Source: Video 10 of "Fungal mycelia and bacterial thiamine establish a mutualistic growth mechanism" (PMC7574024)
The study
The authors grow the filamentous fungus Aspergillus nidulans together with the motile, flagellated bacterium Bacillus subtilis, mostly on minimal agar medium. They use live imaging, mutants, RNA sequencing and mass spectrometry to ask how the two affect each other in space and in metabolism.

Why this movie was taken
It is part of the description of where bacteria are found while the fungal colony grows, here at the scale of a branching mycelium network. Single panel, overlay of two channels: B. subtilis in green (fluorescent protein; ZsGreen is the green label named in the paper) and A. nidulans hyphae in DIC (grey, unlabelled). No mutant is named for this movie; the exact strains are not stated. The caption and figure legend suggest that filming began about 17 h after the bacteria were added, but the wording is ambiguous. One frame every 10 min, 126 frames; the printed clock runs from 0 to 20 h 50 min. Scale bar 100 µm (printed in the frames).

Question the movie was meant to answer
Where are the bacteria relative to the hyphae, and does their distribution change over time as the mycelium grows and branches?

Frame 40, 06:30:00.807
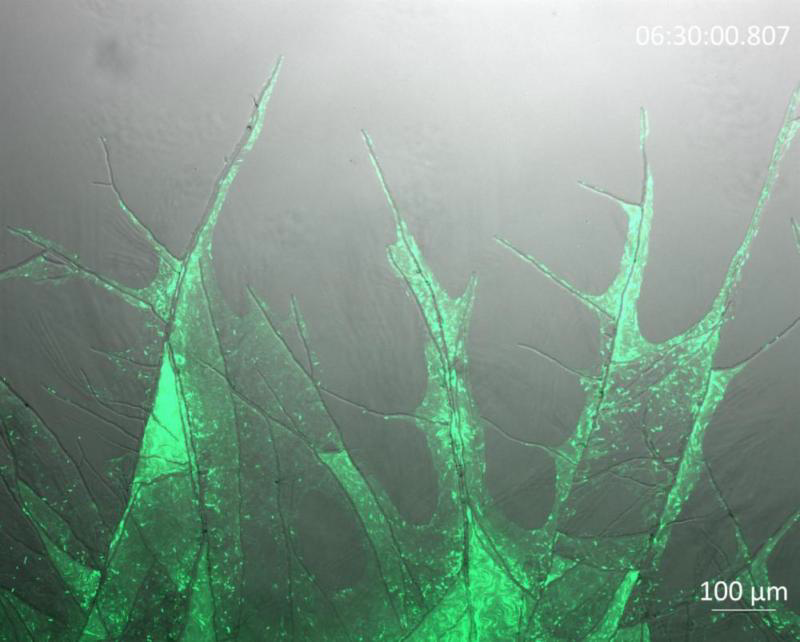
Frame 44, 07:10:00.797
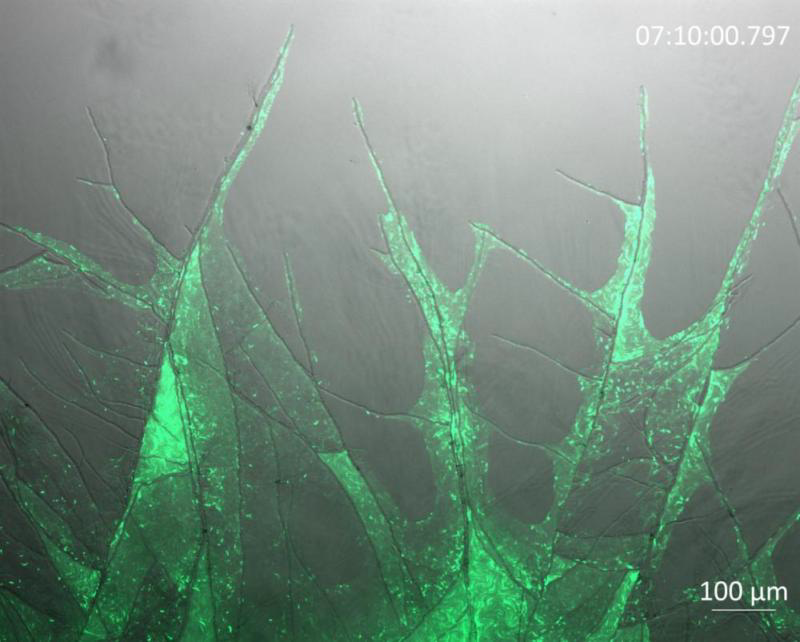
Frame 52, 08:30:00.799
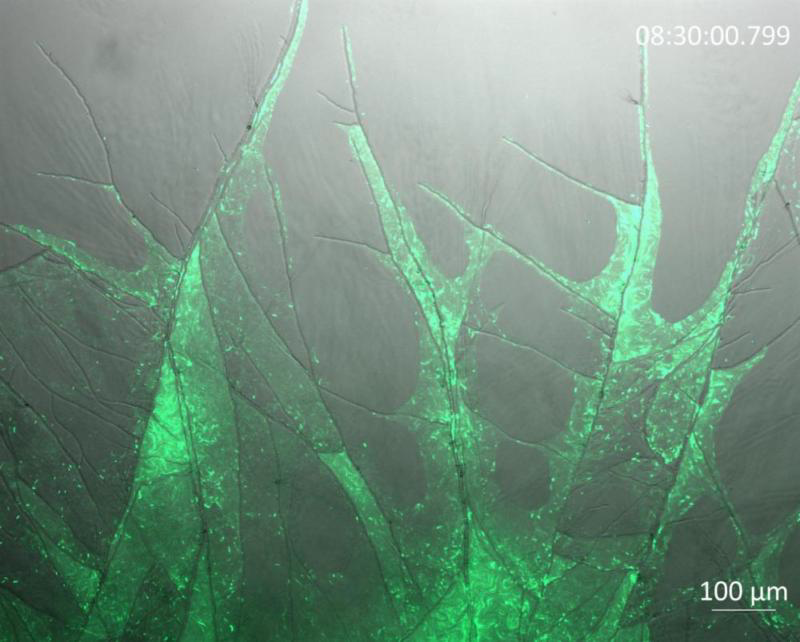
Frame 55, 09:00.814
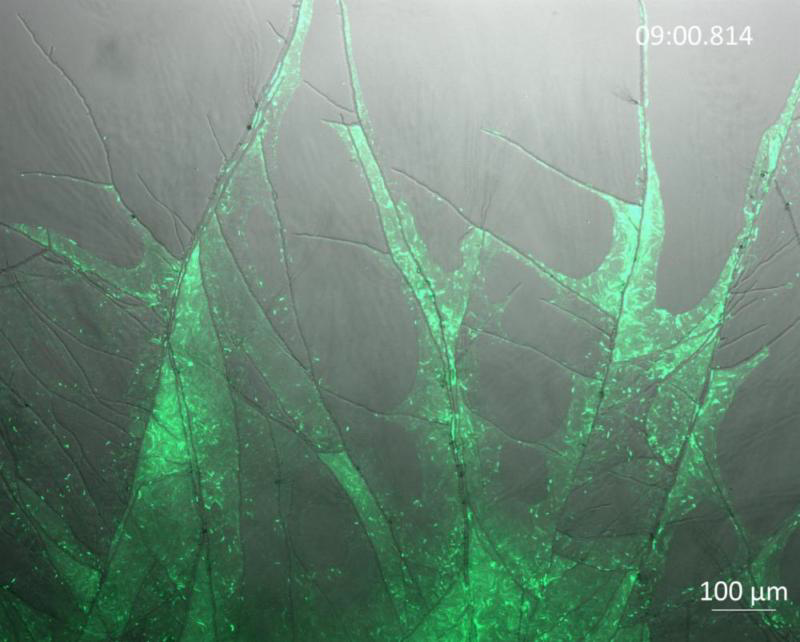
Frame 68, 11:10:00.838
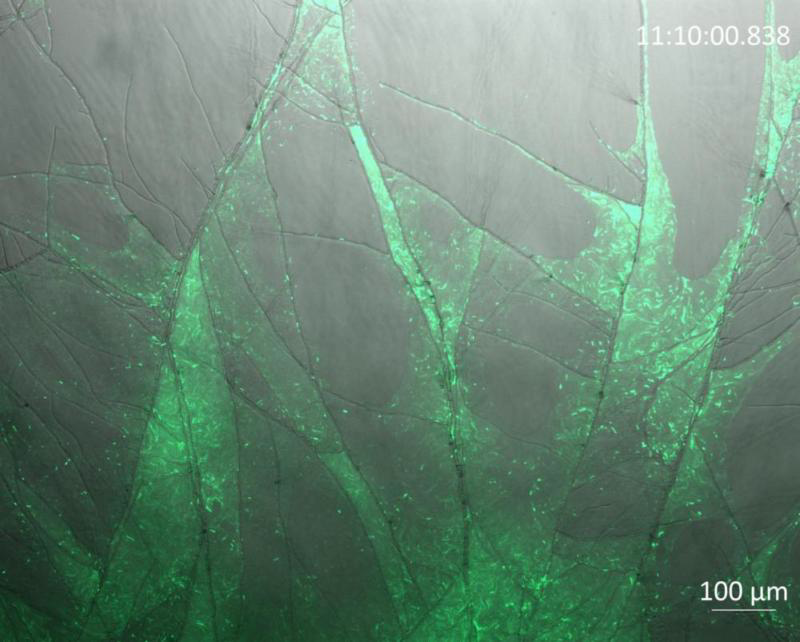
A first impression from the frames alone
A colonised branch loses its bacteria within about 10-20 minutes. B. subtilis lined the distal branch, gathered in a small patch behind the tip by 8:50, and was gone by 9:00 while the hypha stayed in place. Fungal highways are usually described as one-way colonisation routes. Pooling followed by abrupt loss looks like a liquid sleeve beading up, breaking and draining into a neighbouring film, which would make the highway reversible. Collective swimming away is an alternative. The loss is visible; the mechanism is inferred.

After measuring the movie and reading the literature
Bacteria leave one fungal branch for its neighbour
In two of four close encounters examined in one movie, a bacteria-coated fungal branch tip lost nearly all its bacteria within 10 minutes as it neared another thread, while bacterial signal rose on that neighbour; whether liquid flow or swimming carried them was not tested.

What could not be tested comes first: no file here has labelled liquid, fast frames of an encounter, or flagella-less cells on a coated tip (V5 and V8 lack them). The mechanism therefore stays open.

The loss itself is real. From frame 51 to 54 the bacterial coat shifts from the base half to the tip half of the outer ~126 um of the branch and fans out towards the central hypha. At frame 55 the tip-half signal has dropped from 22.4 to 0.1 while the hypha's contrast is unchanged. A whole-field green drop of 11% falls on the same frame, too small to explain it, and a sister branch barely changes.

In the same interval the near flank of the central hypha gains a coat. The branch loses ~21,500 units; the flank gains ~14,600 after background control, or ~26,000 raw, the raw figure being inflated by a background shift. Stray cells lie between. At frames 43-44 a second tip, at the right edge, empties as it nears another coated hypha. The upper receiver gains ~70% of the loss, but its lower part dims, leaving a net ~33% in a fluctuating region. Both tips emptied as the gap closed from about 27 to 16 um by eye.

This is 2 of 4 coated encounters examined. In the other two, at frame 43 and on the left side, films joined and no branch emptied. Nearness is therefore not sufficient. Another sudden loss, beside a cross-branch of the central hypha at frame 58, has no measured receiver. Film-to-film transfer is seen at frame 56, and a web between hyphae empties suddenly in V9, but no other opened movie gave a clean tip case.

Transfer to the neighbour is the best inference. Joined liquid sleeves would permit it, by drainage or by swimming; at ~30 um/s, cells could cross in seconds. Work on printed films finds no flow in thin ones, which counts against assuming drainage. A reversible highway is not shown: the base does not clearly gain, though a minor return is not excluded, and the branch is partly recolonised within about an hour.

The paper uses Video 10 and Fig 2E only for spread and filling. Moving liquid, pools and contact-triggered mobilisation on hyphae are known. What remains is a small new case: two branch-tip pools lost abruptly beside a neighbour that gains signal.

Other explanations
1) Collective swimming across a joined wet bridge with the sleeve left intact: ~0.3. For: ~30 um/s on hyphae, so seconds suffice. Against: one-sided emptying and slow refill suggest liquid left too (inference only). Untested.
2) Return to the branch base or bridge film: ~0.1 as main route. The bridge box goes 69.4k to 66.3k and the base coat 33.3 to 30.0. Against my reading: corrected for a field step of -10%, the bridge would show an apparent gain of ~4k, so return of a fifth of the cells is not excluded.
3) Coincidence with independent gain on the receiver: ~0.15 for event 1, lower for both events together.
4) Focus or display step: ~0.02. Step is ~11%, loss ~90%; hypha stays in focus.
5) Lysis or bleaching: ~0.02. Neighbouring cells unaffected in the same interval.

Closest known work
Nearest opened: PMC13637486 (by keyword, not in full; Pseudomonas putida on Pythium ultimum). Same: liquid moves along hyphae, liquid patches connect, bacteria sit in films and pools; lists 'pulsing of the liquid film' and 'bacteria trapped in liquid pools'. Differs: other organisms, microfluidic channel; passages read do not describe a tip emptying near a neighbour.
PMC5780524 (opened by keyword; Serratia on Mucor): contact with a hypha's liquid layer suddenly mobilises a colony. Differs: colony to hypha, not hypha to hypha.
PMC9476585 (opened by keyword): thick printed films carry cells by flow, thin (0.14 mm) films had no flow. This counts against assuming drainage.
PMC7574024: source, opened.
PMC12718235: abstract only.
Left as new: the abrupt loss of a branch-tip pool with gain on a neighbouring hypha, n = 2.

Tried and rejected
Abrupt-loss detector on the main movie: 14 hits, including the target (frame 55) and second event (frame 44); not all hits inspected. Same detector on V6, V8, V9: 196-289 hits each, mostly moving clumps, not evidence; only selected V6 and V9 hits viewed. Upper left side branch, suspected loss: gradual thinning only. First mass balance with one background patch was unreliable (background jumped 11, 7, 11), replaced by two-flank measurement.

